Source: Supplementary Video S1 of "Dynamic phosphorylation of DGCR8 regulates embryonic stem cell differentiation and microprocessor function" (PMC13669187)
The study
DGCR8 is a partner of DROSHA in the Microprocessor, which processes microRNA precursors. The authors edit E14 mouse embryonic stem cells so that one phosphorylation site of DGCR8 can no longer be phosphorylated (S95A, or S238A/- with the other allele disrupted), and compare their differentiation with wild type.

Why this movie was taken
It belongs to the spontaneous differentiation test. Embryoid bodies form in hanging drops of 200 cells for 2 days, then grow on gelatin-coated wells without LIF for up to 10 more days. Cultures were inspected live for cardiomyocytes. One panel, transmitted light, no fluorescent marker; the blue tint is not a reporter. The movie has no caption and the frames carry no genotype or day label: wild type is likely but not certain. Frame interval and clock are not given; many frames are repeats. The scale bar reads 100 pixel, with no micrometre value.

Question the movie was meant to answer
Does any part of the culture move during the recording and, if so, where and with what pattern in time?

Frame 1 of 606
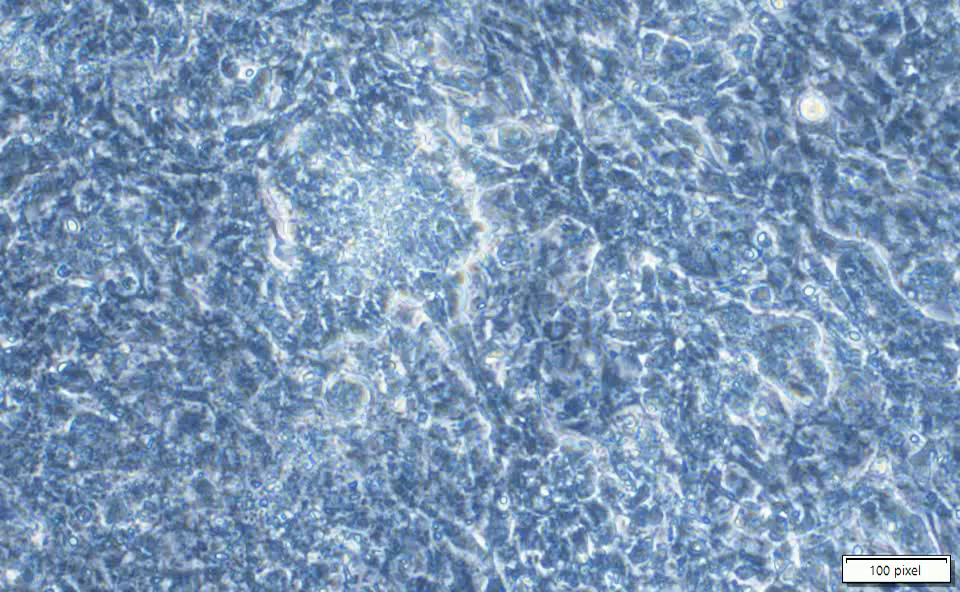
The culture is the outgrowth of an embryoid body, in which mouse embryonic stem cells freed from LIF leave pluripotency and form a mixture of lineages. DGCR8 matters here because, with DROSHA, it processes the microRNA precursors. In other work, stem cells lacking DGCR8 silence their pluripotency program poorly and differentiate badly, so the study asks whether losing one phosphorylation site has a related effect.

Cardiomyocytes give a functional readout. In embryoid bodies generally, they fire spontaneously, calcium entry and release activate their sarcomeres, and gap junctions spread each impulse so that a patch contracts together. Rhythmic, local shortening that tugs on its neighbours would therefore suggest working cardiac muscle, whereas crawling or drift would not.

At this moment the cells form a crowded, nearly continuous and uneven layer. A compact, finely textured mound, with bright phase borders along much of its edge, is probably a multilayered aggregate. Elongated cells and cord-like ridges run around it, with larger, flatter cell groups farther out and scattered round bodies that may be dead or loosely attached cells. This variety fits advanced differentiation, but shape alone identifies no lineage, and a single frame cannot show whether the mound or anything else contracts.

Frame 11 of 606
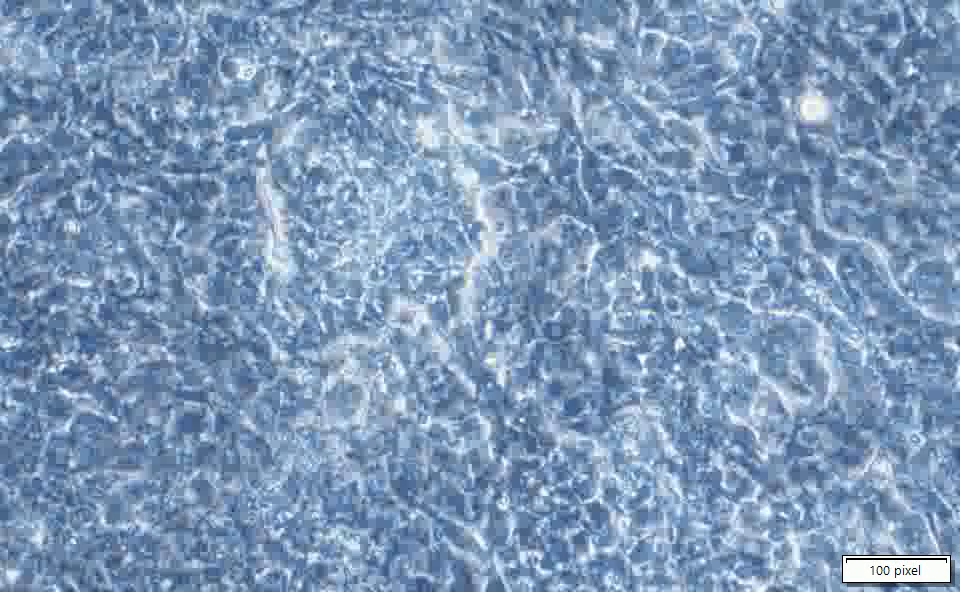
The mound is probably relaxing from a contraction that was already under way when the recording began. Between frames 1 and 3 both of its long borders move outward by nearly the same amount, and its fine, bright interior opens into coarser cell outlines; it settles fully by frame 11. The step is so abrupt that frames may be missing, so its speed says nothing about how fast the tissue relaxes.

The mound is not alone. A smaller cobbled cell cluster, about one mound-width beyond its lower right margin, spreads back about half as far at the same time, and a few ridge-like groups on that flank shift more weakly. The upper right tissue and the cells farther to the left hold their places, so this is neither stage drift nor refocusing.

If these are cardiomyocytes, calcium would be returning to the sarcoplasmic reticulum or leaving the cells, crossbridges would be releasing, and stretched neighbours and matrix would be pulling the patches back out. A pull by cells at the margin remains possible, and one movement shows no rhythm. Strong compression by frame 11 prevents reading its fine texture as biology.

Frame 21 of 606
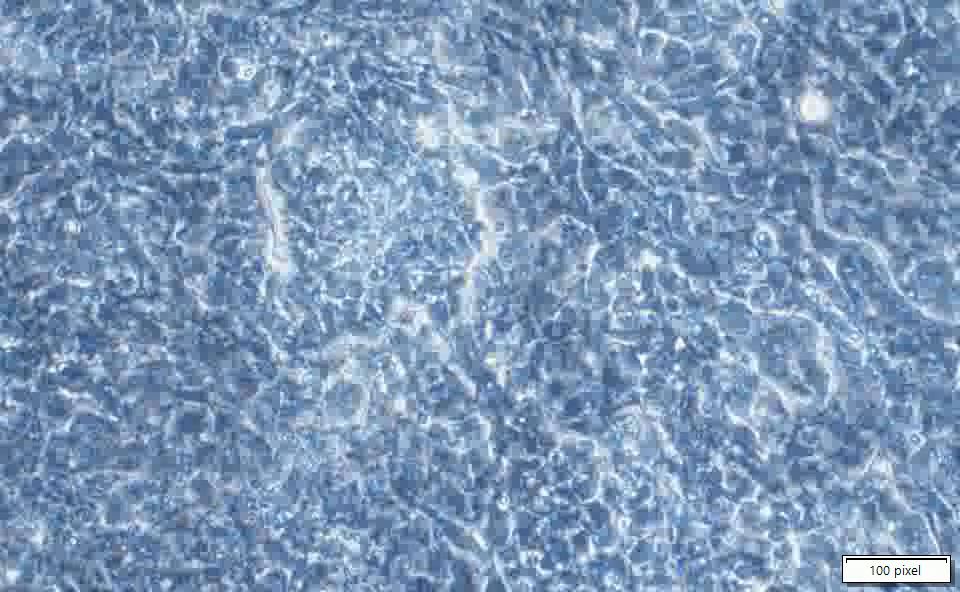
The mound stays at rest in its widened state. Its two long borders keep their separation, its interior keeps the open cell outlines, and the ridges and rounded cells farther out also hold their places. The slight change in fine texture at the end appears across the whole culture at once, so it reflects compression rather than activity by any cell group.

This pause after the earlier widening is what a patch of heart muscle would show between beats, with cytosolic calcium low and the sarcomeres relaxed while pacemaker-like cells slowly depolarize toward the next impulse. That remains a guess, because a single passive shift followed by stillness would look the same. The mound does not keep spreading, which argues somewhat against steady crawling or drift. Because many frames are repeats, the length of the rest cannot be measured; a return of the same inward movement would be needed to show beating.

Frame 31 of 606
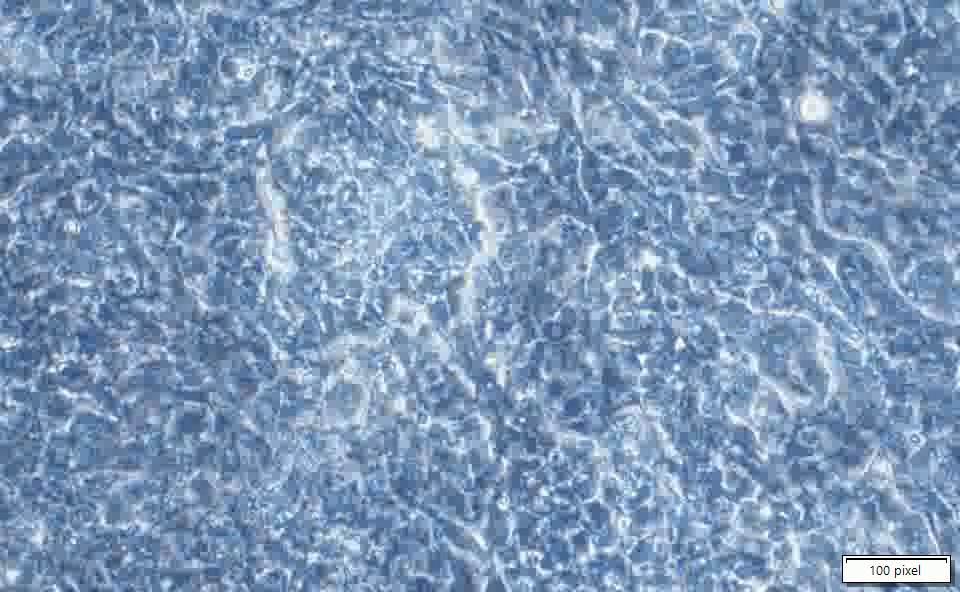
The mound stays at rest for almost the whole interval, its two borders and interior cell outlines unchanged and the surrounding ridges in place. Only in the last frame do its interior cell outlines blur and rearrange slightly, and the lower end of the left border and the bright cells below the mound seem to shift by a very small amount. The cell groups farther out show no matching shift.

This could be the first shortening of a new contraction, in which calcium rises in a few coupled cardiomyocytes and their sarcomeres begin to pull before the borders are drawn in. That is only a guess: the change is close to what compression can produce, and the borders have not clearly come closer together. The long stillness still fits relaxed muscle between beats but does not prove it. Clear inward movement of the borders, followed by widening, would be the first evidence of a repeat.

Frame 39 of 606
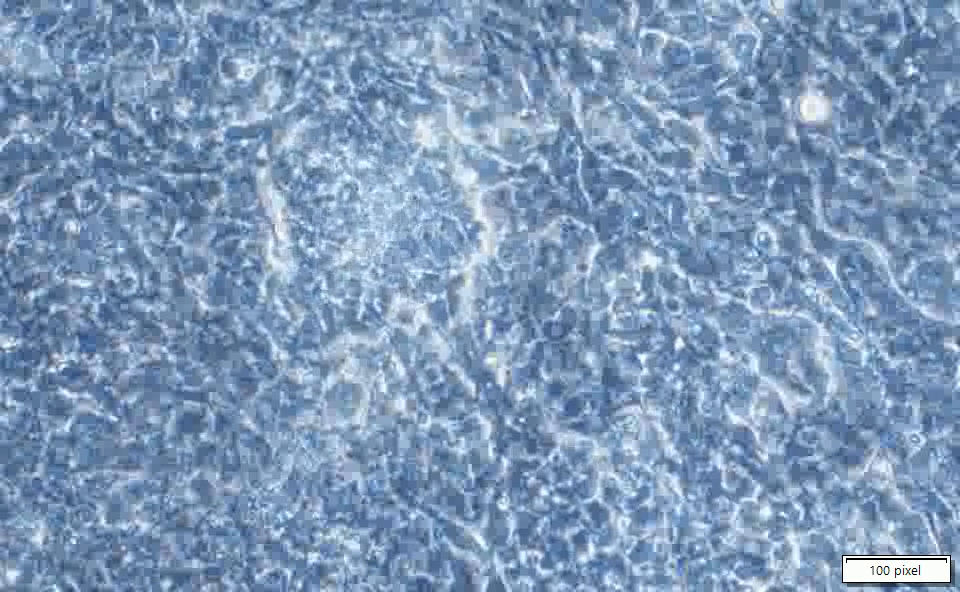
The mound is contracting a second time. Within a frame or two of frame 31 its interior switches from open cell outlines to the fine, bright texture it had at the start, and tissue from every side moves in toward its centre. Both long borders are drawn inward, the left only slightly farther, and cells above the upper edge are pulled in as well. This supports my tentative reading of frame 31 as the start of a new shortening.

Other cells contract too. The cobbled cluster beyond the lower right margin draws together almost at the same time, moving about half as far, and the ridge-like groups on that flank follow by frame 35. Tissue between the cluster and the mound hardly moves, so the cluster must be making its own force.

The return to an earlier state argues against steady crawling or a single passive shift. If these are cardiomyocytes, a spreading impulse would release calcium across coupled cells, and shortening sarcomeres would bunch and thicken each patch, altering its phase contrast. The mound peaks near frame 35 and has recovered about three quarters of its displacement by frame 39. Two episodes do not establish a regular rhythm.

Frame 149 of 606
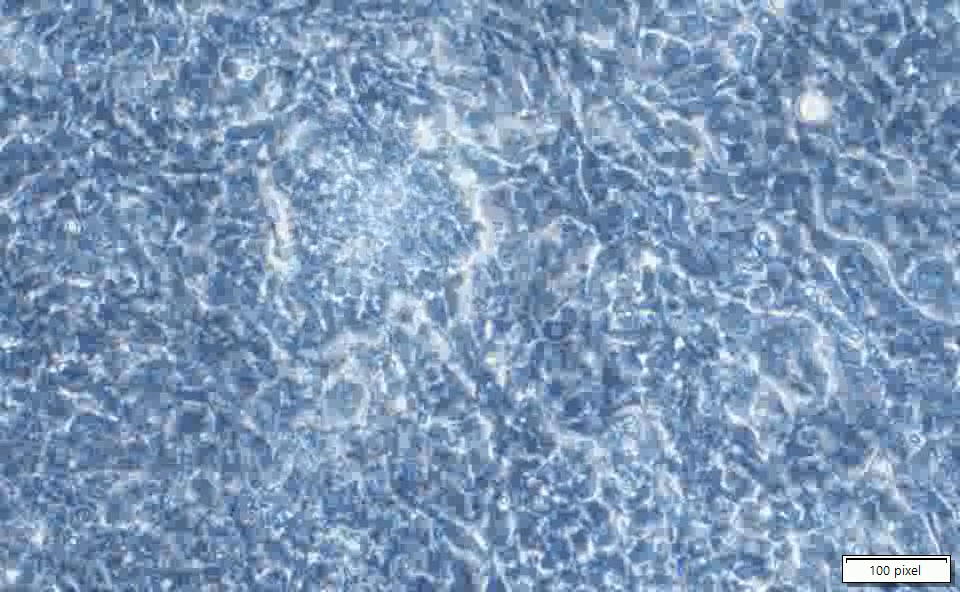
The mound keeps contracting and relaxing, and it is now best read as a beating patch, most likely of cardiomyocytes. Three beats fall in this interval, starting near frames 67, 106 and 144, about 38 frames apart. The second has mostly relaxed by about 115, the mound rests until about 143, and it is still contracted at 149. The movement therefore repeats, and the spacing is fairly even so far.

Each contraction pulls the mound's margins inward from all sides, and the patch then returns to nearly the same shape, as expected if stretched neighbours and matrix re-extend it after calcium is cleared. Pacemaker-like cells probably drive each beat through gap junctions.

The cobbled cluster beyond the lower right margin contracts with every one of these beats, essentially together with the mound. The ridge-like groups on the same flank also join each time, starting a frame or two later. One-to-one firing across nearly still tissue suggests that the foci are excited together rather than dragged by the mound. The upper right tissue stays still. Other spontaneously active muscle cannot be excluded without a clock or lineage marker.

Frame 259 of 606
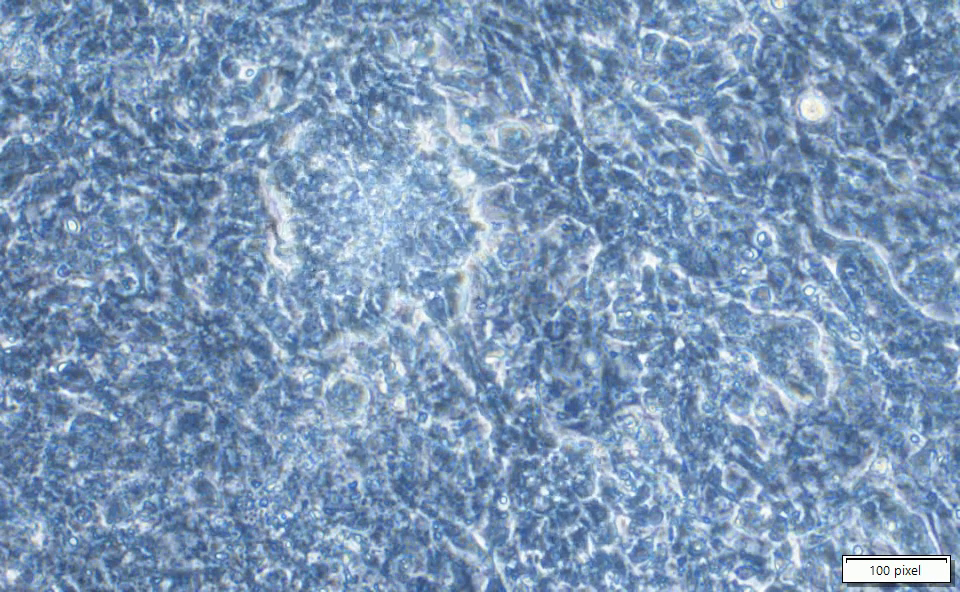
The mound is still beating as it did before, with contractions starting near frames 179, 218 and 256. It reaches full shortening about three frames after each onset, has almost recovered by about nine, and rests for most of the remaining cycle. The spacing of about 36 to 39 frames favours a fairly regular rhythm, though repeated frames prevent giving a rate. The displacement is about the same in each beat, so the cells appear to restore their ion gradients and calcium stores in between, with no visible fatigue.

The image is sharper around the last beat and shows the order of activity better. At frame 257 the mound and the cobbled cluster beyond its lower right margin have reached about four fifths of their full shortening, while the ridge-like groups on that flank have barely begun; by 259 these have moved too. The nearest of them moves away from the mound, so the mound cannot be pulling it. If these are cardiomyocytes, the impulse probably reaches them later through slow or sparse coupling, although slower force development could also delay them. The upper right tissue takes no visible part.

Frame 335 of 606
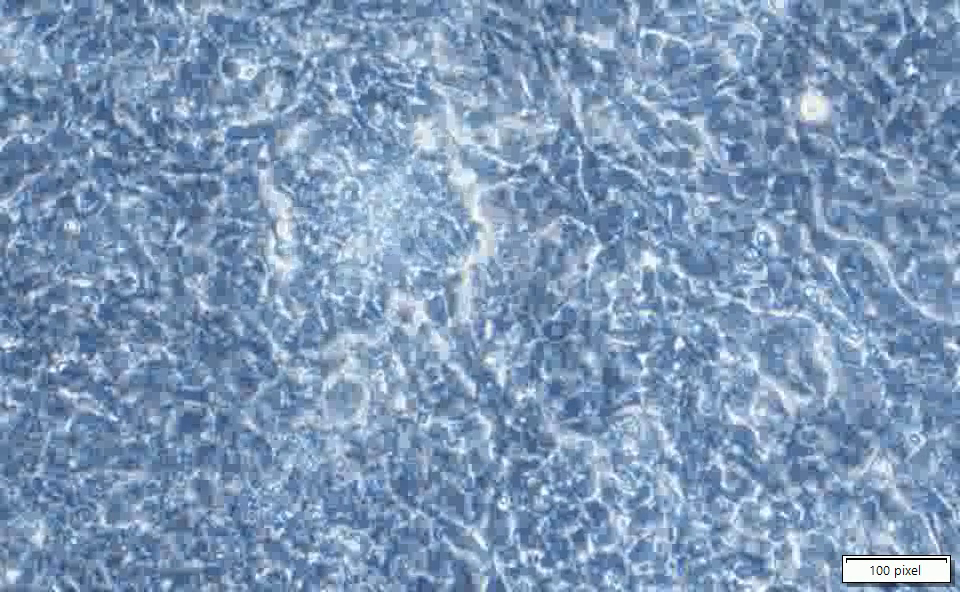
The mound is still beating in the same place with the same sequence, so the patch has kept its contractile function without visible fatigue. It contracts from about frame 296, has mostly recovered by 305, rests until about 330, and contracts again from about 331, so it is near full shortening at 335. As it contracts, both long borders move inward, the left a little farther than the right, with tissue above and below also drawn toward the centre. Shortening is therefore nearly radial, although heavier compression blurs the cell detail.

The contraction onsets near frames 32, 144, 256 and 331 lie close to multiples of about 37.5 frames, which strengthens the case for a steady pacemaker rhythm. Relaxation takes longer than onset, as expected if calcium release is abrupt and its removal by pumps and exchangers is slower.

The cluster beyond the lower right margin and the ridge-like groups on that flank contract with both beats, the ridges again slightly late, so the foci remain coupled one to one. None of this identifies the genotype, and cardiomyocyte identity still rests on behaviour alone.

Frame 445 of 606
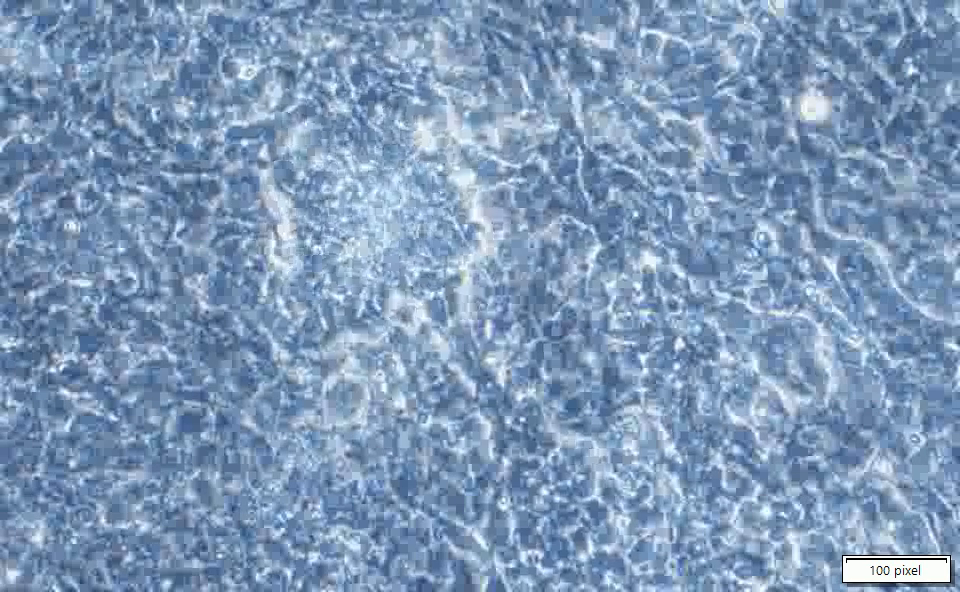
The mound is still beating at about the same pace and in the same place, so its pacemaking and contractile machinery remain intact. Contractions start near frames 368, 404 and 443, about 36 to 39 frames apart. In the second, the mound is fully shortened at 407 and has largely recovered by about 413; it then rests until the next onset, so it is again contracted at 445.

Each contraction makes the mound's centre fine and bright and draws in tissue from all sides. The left border yields only slightly more than the right, beat after beat, which points to a fixed arrangement of contractile cells and attachments. The shortening is confined to the core; the cells around it are stretched as their inner side is pulled in. In other work, calcium released inside mouse stem cell-derived cardiomyocytes activates the sodium-calcium exchanger, whose inward current, with pacemaker current, helps them fire without nerves (PMC6042741); that could drive this rhythm.

The separate cluster and the ridge-like groups on the mound's right flank contract with all three beats. The active area has not visibly spread.

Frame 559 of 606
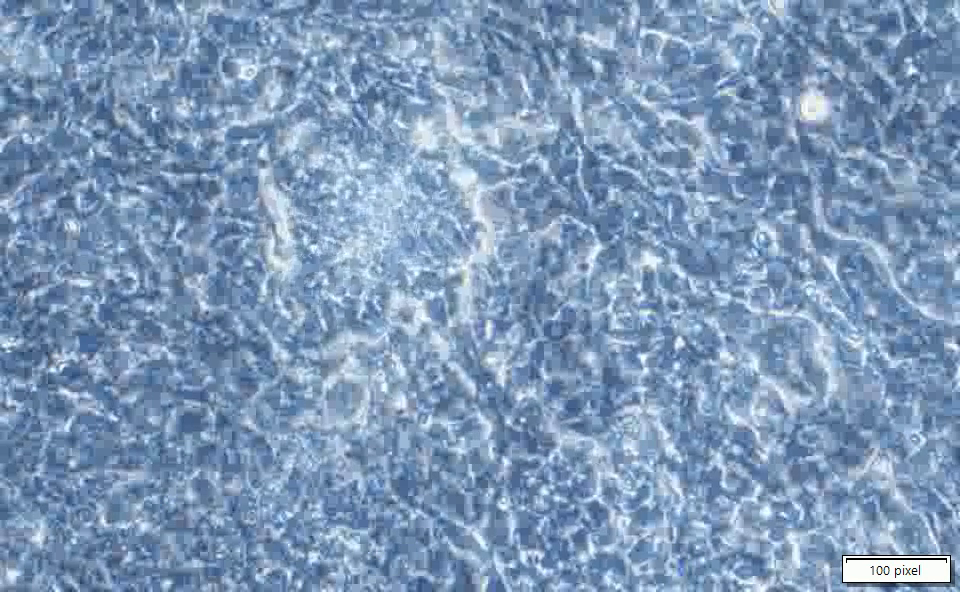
The mound is still beating with the same cycle, so nothing in its contractile performance has visibly changed. Contractions start near frames 479, 518 and 554, at intervals of 36 to 38 frames, and pull its margins in as far as before. The mound is fully shortened at 521, has mostly recovered by about 527 and rests through 553; at 559 the last contraction is already easing.

Contraction and relaxation fill roughly a quarter of each cycle and rest the remainder. In cardiomyocytes, such a rest would let pumps and exchangers keep cytosolic calcium low and recover stores while the pacemaker cells depolarize. The bright body just below the mound moves a short way toward it with each beat, so the patch tugs on attached neighbours.

Beyond that pulled rim, the separate cobbled cluster shortens almost together with the mound, and the ridge-like groups on the right flank follow a frame or two later and let go later as well. The set of contracting foci is the same as earlier in the recording, so neither recruitment nor loss is visible.

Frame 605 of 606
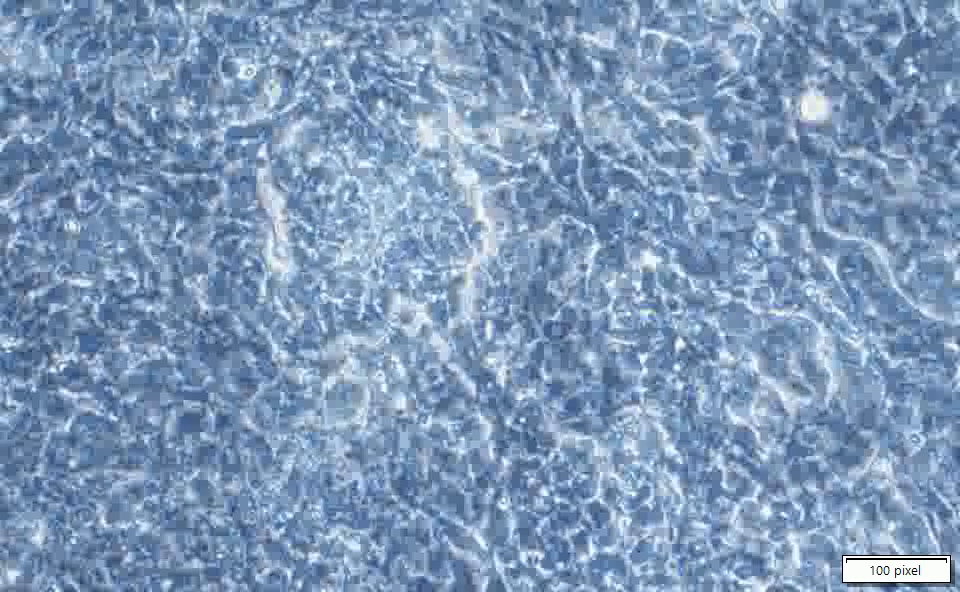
The mound relaxes, completes a rest and contracts once more, so the patch is still driving itself rhythmically as the recording ends. Most of its recovery is over by frame 563; it then rests until a new contraction starts near 593, reaches full shortening by about 597 and has almost reopened by 605. Two successive contractions, near 554 and 593, bracket a single rest of the length expected from the earlier beats.

The cobbled cluster beyond the mound's lower right margin contracts with this beat, and the ridge-like groups on that flank join slightly later, as before. Cells in the upper right tissue and far to the left never visibly shorten.

The culture therefore contains one dominant, rhythmically contracting mound and several smaller foci that beat in step with it, most likely coupled cardiomyocytes, each beat probably a calcium release followed by slower removal. At least this outgrowth seems to have reached functional muscle, but without genotype or a comparison culture, it cannot show what DGCR8 phosphorylation contributes.

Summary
The mound works as a self-driven contractile patch, most likely of coupled cardiomyocytes within a mixed embryoid body outgrowth, and smaller foci beat in step with it. It starts the movie contracted, is nearly relaxed by frame 3 and then beats to the end. Sixteen further contractions begin near frames 32, 67, 106, 144, 179, 218 and so on to about 594. They come 36 to 40 frames apart, 37.5 on average.

At each onset the mound's interior turns fine and bright, and tissue moves toward its centre from all sides within about three frames. It has almost reopened by nine to ten frames and rests for roughly three quarters of the cycle. In cardiomyocytes generally, a pacemaker impulse spreads through gap junctions, calcium activates the sarcomeres, and slower pumping and exchange let them relax. The core shortens while the rim around it is stretched; that elastic rim probably re-extends the patch, which returns to nearly the same position after every beat without visible fatigue, drift or growth of the active area.

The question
The movie answers this clearly: several parts of the culture move, all with the same rhythm. The compact mound moves most. A cobbled cluster about one mound-width beyond its lower right margin contracts with every beat, nearly at the same moment and about half as far. An arc of ridge-like groups on the mound's right flank also moves with every beat, more weakly and one to two frames later. Frames 1, 149, 259, 335, 445 and 559 show the mound contracted, frames 11 and 21 at rest, frames 39 and 605 largely relaxed, and frame 31 at the very start of a beat. Tissue just outside the mound, including that above its upper edge, is pulled toward it, while the upper right tissue stays still.

Rate in beats per minute is unknown, because there is no clock and many frames are repeats. Cardiomyocyte identity is inferred from behaviour, and genotype and any effect of DGCR8 phosphorylation remain unanswered.

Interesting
First, the mound shortens almost radially. Both borders yield, the left slightly more, and a stretched rim surrounds the shortening core. I am confident of this pattern; whether the small asymmetry reflects anchorage or the position of contractile cells is open. Traction force microscopy followed by sarcomeric actinin staining would separate these.

Second, separate foci beat one to one with the mound although tissue between them hardly moves, and the nearest ridge moves away from the mound as it contracts. They are therefore probably excited together rather than dragged. Thin strands of cardiomyocytes or other coupled cells could carry the impulse; in culture, fibroblasts can link cardiomyocytes electrically but slow conduction (PMC3123623). The later start of the ridges fits a delayed impulse, but slower force development or sparse frames could contribute. Calcium imaging with troponin T and connexin 43 staining would show the path.

Third, successive intervals vary by only a few frames and all foci follow them, suggesting one dominant pacemaker. I am moderately sure, since repeated frames could hide or create small variation. Time-stamped calcium or voltage imaging would locate where each beat starts, and blocking pacemaker current with ivabradine, or ryanodine receptor release, would test what sets the rhythm.

